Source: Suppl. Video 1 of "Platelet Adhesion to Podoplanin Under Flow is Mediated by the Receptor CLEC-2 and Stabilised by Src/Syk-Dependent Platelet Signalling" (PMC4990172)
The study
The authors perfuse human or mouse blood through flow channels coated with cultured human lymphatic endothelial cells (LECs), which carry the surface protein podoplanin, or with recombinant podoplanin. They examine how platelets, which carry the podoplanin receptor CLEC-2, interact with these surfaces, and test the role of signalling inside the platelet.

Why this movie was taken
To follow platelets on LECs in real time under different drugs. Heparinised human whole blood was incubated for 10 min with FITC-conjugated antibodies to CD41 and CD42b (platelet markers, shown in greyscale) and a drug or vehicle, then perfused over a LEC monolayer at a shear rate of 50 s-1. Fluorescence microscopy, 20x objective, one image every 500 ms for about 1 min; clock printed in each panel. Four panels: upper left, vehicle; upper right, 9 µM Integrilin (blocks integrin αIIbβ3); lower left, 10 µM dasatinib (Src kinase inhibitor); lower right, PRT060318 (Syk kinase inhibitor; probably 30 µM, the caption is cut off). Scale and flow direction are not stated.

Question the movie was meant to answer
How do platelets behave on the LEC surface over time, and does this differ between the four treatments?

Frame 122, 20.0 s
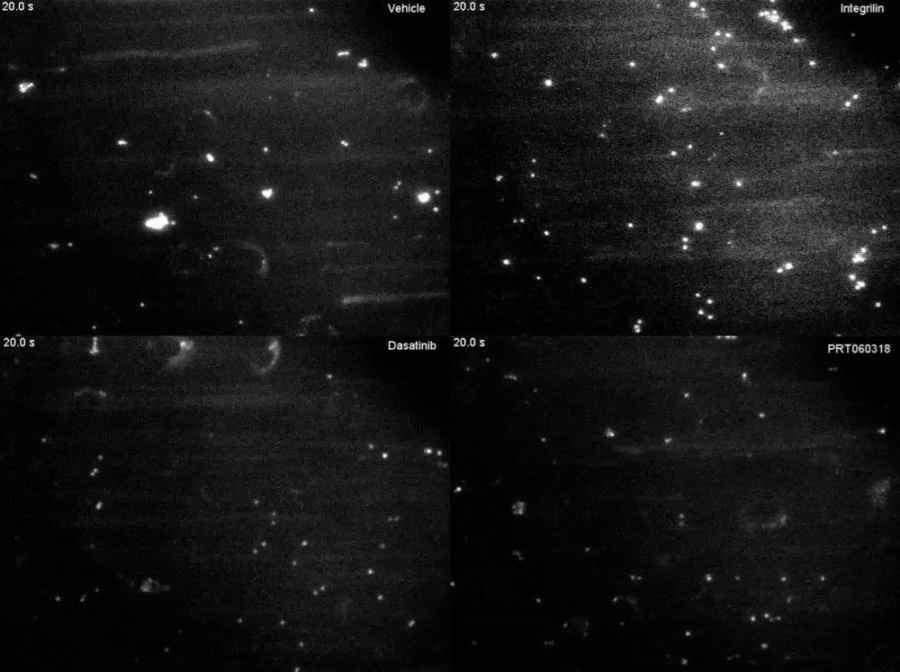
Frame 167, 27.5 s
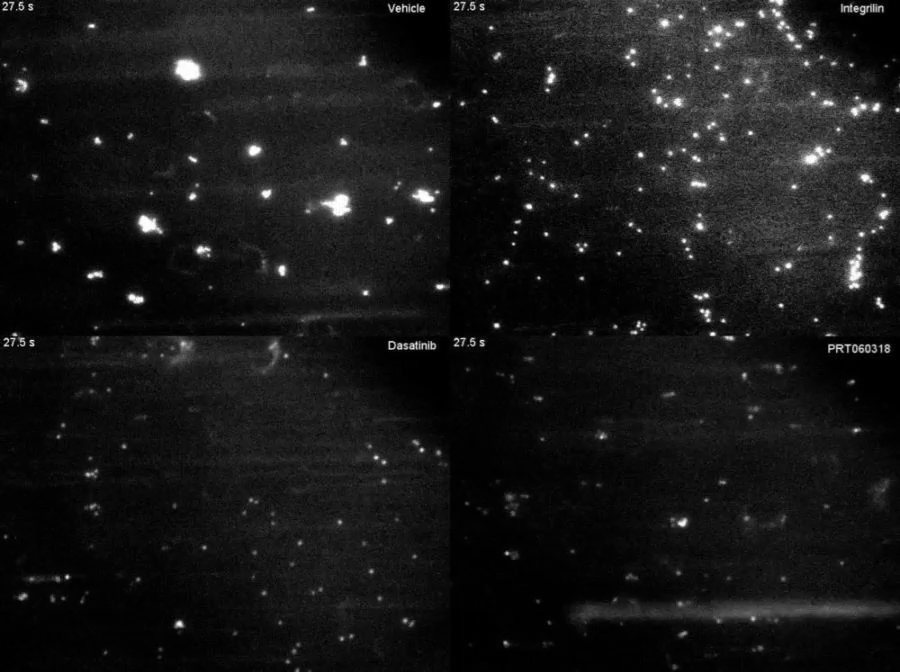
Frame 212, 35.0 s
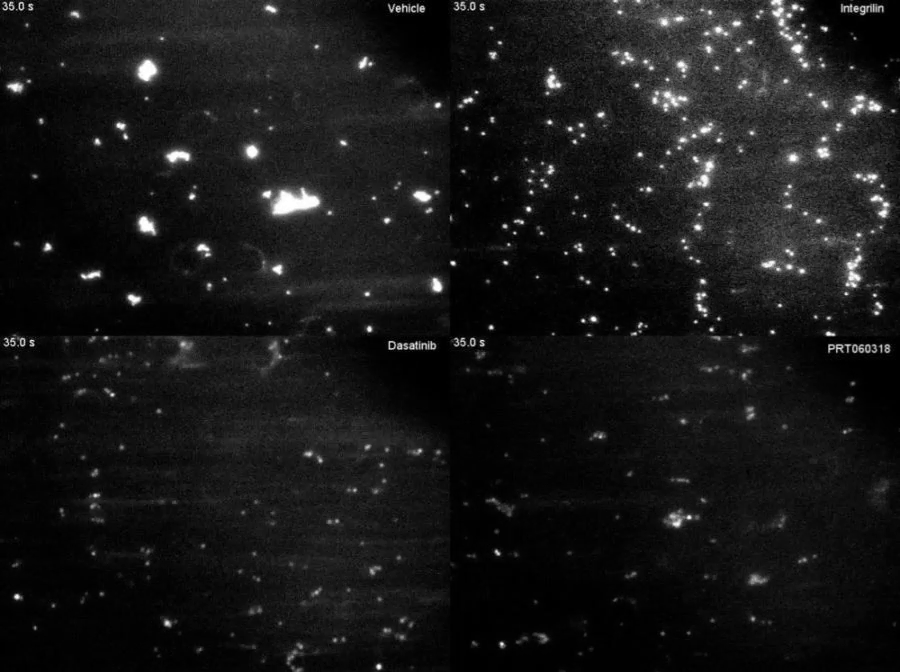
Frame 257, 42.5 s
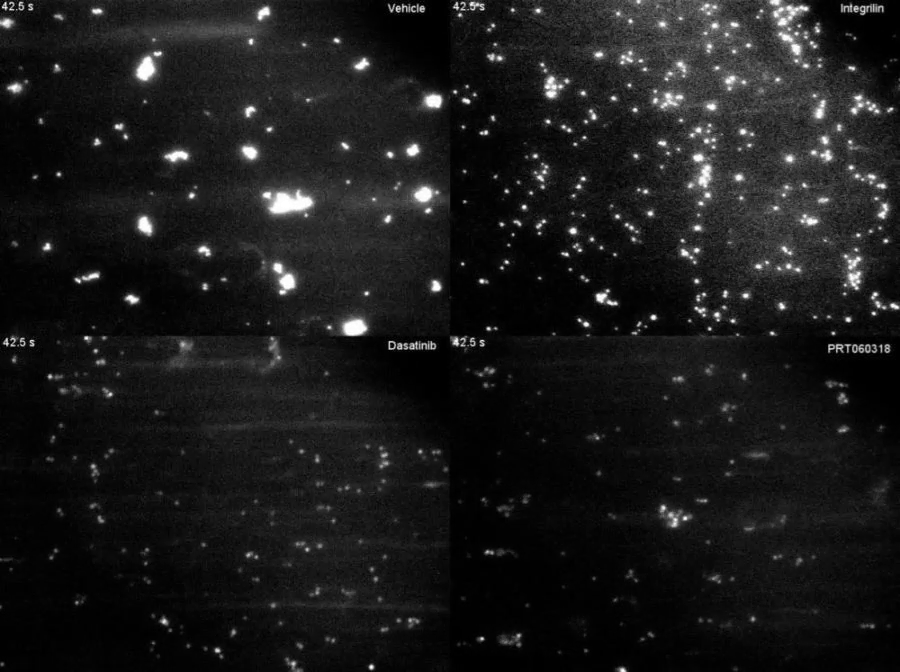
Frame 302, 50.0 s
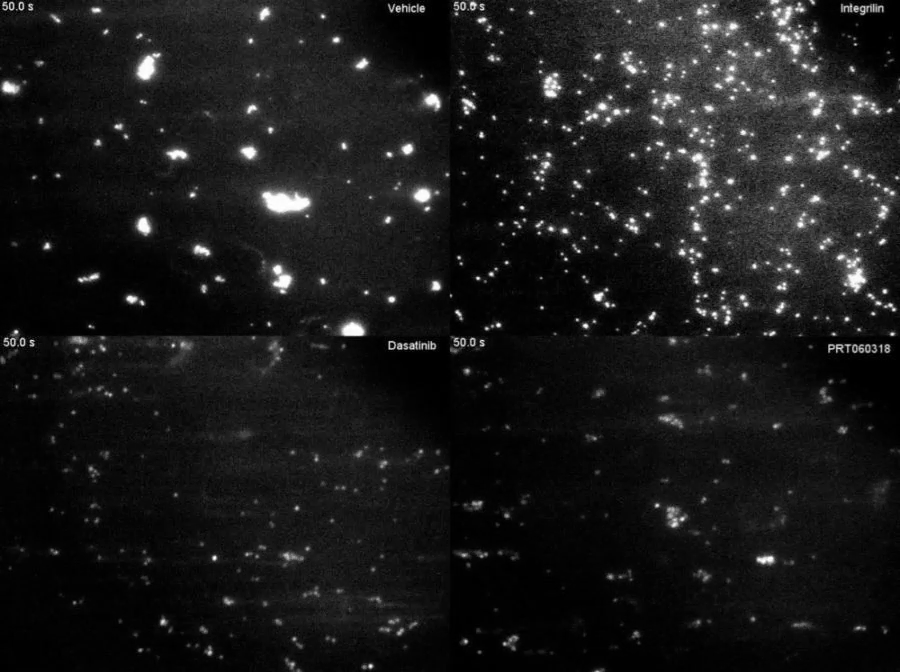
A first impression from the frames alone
Vehicle aggregates slide, slow and arrest over several seconds, and joining new material restarts the slide. Seen: three bulky aggregates are not fixed when they land. Each moves along the flow past fixed neighbours, covers less distance in successive frames, then stops. The upper one moves far between 25.0 and 27.5 s, a little by 28.5 s and hardly after 30.5 s. The central one is nearly still from 27.5 to 28.5 s, slides again after it enlarges at 30.5-31.0 s, and slows to near rest by about 37 s. Inference: drag on a larger mass breaks existing bonds, then anchorage builds over seconds, as expected if signalling recruits more receptors or activates integrin after contact. Bulky groups with Syk blocked slide too, but some leave (39.5-42.0 s). The slowing time could therefore be a live readout of signalling-dependent anchorage, which endpoint coverage would miss.

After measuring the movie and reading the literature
Platelet clumps slide, then stop, on lymphatic cells
In one movie, clumps of platelets that landed on lymphatic lining cells slid downstream and came to rest within seconds, but smaller platelet objects did the same, one clump stopped only on reaching a platelet already stuck there, and newly joined material seldom restarted a slide.

What failed or could not be tested comes first. Whether signalling causes the slowing cannot be tested here: no movie adds a drug after landing or images calcium, and each drug is one field. Bulky sliding did not repeat on recombinant podoplanin: 0 of 6 bulky tracks moved early. Joining restarted a slide after only 3 of 11 joins on lymphatic cells, 0 of 5 on recombinant podoplanin and 1 of 7 with Integrilin.

What is seen: in the vehicle panel all three named clumps slide past fixed neighbours and come to rest, but differently. A slows smoothly, time constant about 2.5 s, apparently dragging a platelet it landed on (inferred). B pauses for a second, breaks loose with nothing visible joining it, runs about 155 px and slows again. C enlarges, slides at nearly constant speed for 4 s, and comes to rest as its front closes on a held platelet. That last stop is what the first reader said would refute the idea; it accounts for one clump of three.

Slowing is not special to clumps. Among objects that lasted 12 s and moved early, 30 of 36 slowed to under a quarter of their speed in vehicle, 74 of 99 with Integrilin, 27 of 35 with dasatinib and 18 of 34 with the Syk inhibitor. So slowing occurs with integrin blocked, and Src blockade does not remove it in objects that stay bound.

The Syk panel does differ. Late creep was 0.54 against 0.10 px/s, and the difference survives four detector settings, including one equal threshold for all panels (p 0.0002-0.03). Against it: dasatinib shows no such difference, recombinant podoplanin is borderline (p=0.05), and within the field it reaches significance only in the right and bottom halves (left p=0.26, top p=0.10). For bulky clumps there are two Syk-inhibited early movers lasting 12 s, too few to test; a third moved at steady speed and left.

The source paper states that adhesion involves initial rolling then stable binding, that Src and Syk blockade lowers stability and Integrilin does not (Figure 6). All six figures and the supplement were checked; none plots speed or joins. It suggests receptor clustering, which a related paper shows on bilayers. Searches found no report of clump slides on podoplanin, but covered titles and abstracts only.

Conclusion: real motion, an ordinary extension of roll-then-stick to clumps in one field, with obstruction and bond failure mixed in. Slowing time is a poor readout of signalling; residual creep under Syk blockade is a lead needing replicate fields.

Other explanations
1. Signalling-dependent anchorage built after landing (first reader): 30% as a material contributor. The decisive tests (inhibitor or calcium dye after landing, replicates) cannot be run here. Against: dasatinib survivors slow like vehicle (27/35 vs 30/36; late speed p 0.40-1.0 under four detector settings); on LECs 18/34 PRT objects still slow; the vehicle-PRT gap is only borderline on hFcPDPN (p=0.05; slowed 9/10 vs 5/7, Fisher p=0.54) and not significant in the left or top half of the LEC field (p=0.26, 0.10). For: the LEC vehicle-PRT difference survives all four detector settings, including an equal absolute threshold (late speed p 0.0002-0.03; Fisher p 0.003-0.04; no multiple-test correction), and the right and bottom halves. For bulky clumps it is untestable: 2 PRT early movers lasted 12 s, 1 slowed; another moved at 5-9 px per frame from 39.5 s and was gone by about 42.5 s.
2. alphaIIb-beta3 as the brake: 5% for small objects (Integrilin 74/99 slowed; stability unchanged in the paper). Untested for large clumps, though 4 of 6 bulky Integrilin objects slowed.
3. Collision with a held platelet: 65% for C; possible for one PRT group slowing at the central cluster. 1 of the 3 named clumps; not seen for A or B.
4. Artefact (drift, repeated frames, saturation, display scaling): under 5% for the main slides; real for part of the late creep and the centroid jump at joining.
5. Added drag restarts slides: 50% for C alone; as a rule not supported (8 of 11, 5 of 5 and 6 of 7 joins did not restart).

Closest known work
Nearest, opened: PMC4990172 (source). Same system; rolling then stable binding, stability lowered by Src/Syk block. Differs: scores duration, not speed, and does not describe clumps sliding. Left as new: only the description of clump slides, pauses and one large restart.
PMC4276840 (opened, searched passages only): Src/Syk promote platelet adhesion to mouse LECs at low shear and CLEC-2/podoplanin clustering; same proposed anchorage mechanism; the passages returned show no slowing of aggregates under flow.
PMC10275038 (search opening only, not opened): model of arterial thrombi with bonds forming and breaking under flow; similar idea; arterial, computational.
PMC4284388 (search opening only, not opened): review of VWF/GPIb adhesion; different receptor.
Searches returned no title or opening about sliding of platelet aggregates on podoplanin; this is not proof of absence.

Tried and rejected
Centroid speed before and after joining: rejected, since added mass moves the centroid; replaced by a both-edges test with no-join windows. First age-speed table: survivorship; repeated on tracks of 8 s or more and 12 s or more. First seeds for A and B missed them, and the C seed picked up another object; corrected. Exponential slowing of C: rejected, tau 32 s over 31-35 s. Syk block abolishing slowing: rejected on LECs, 18/34 still slow. Generality of clump sliding to hFcPDPN: rejected, 0/6. One script failed and was rerun.

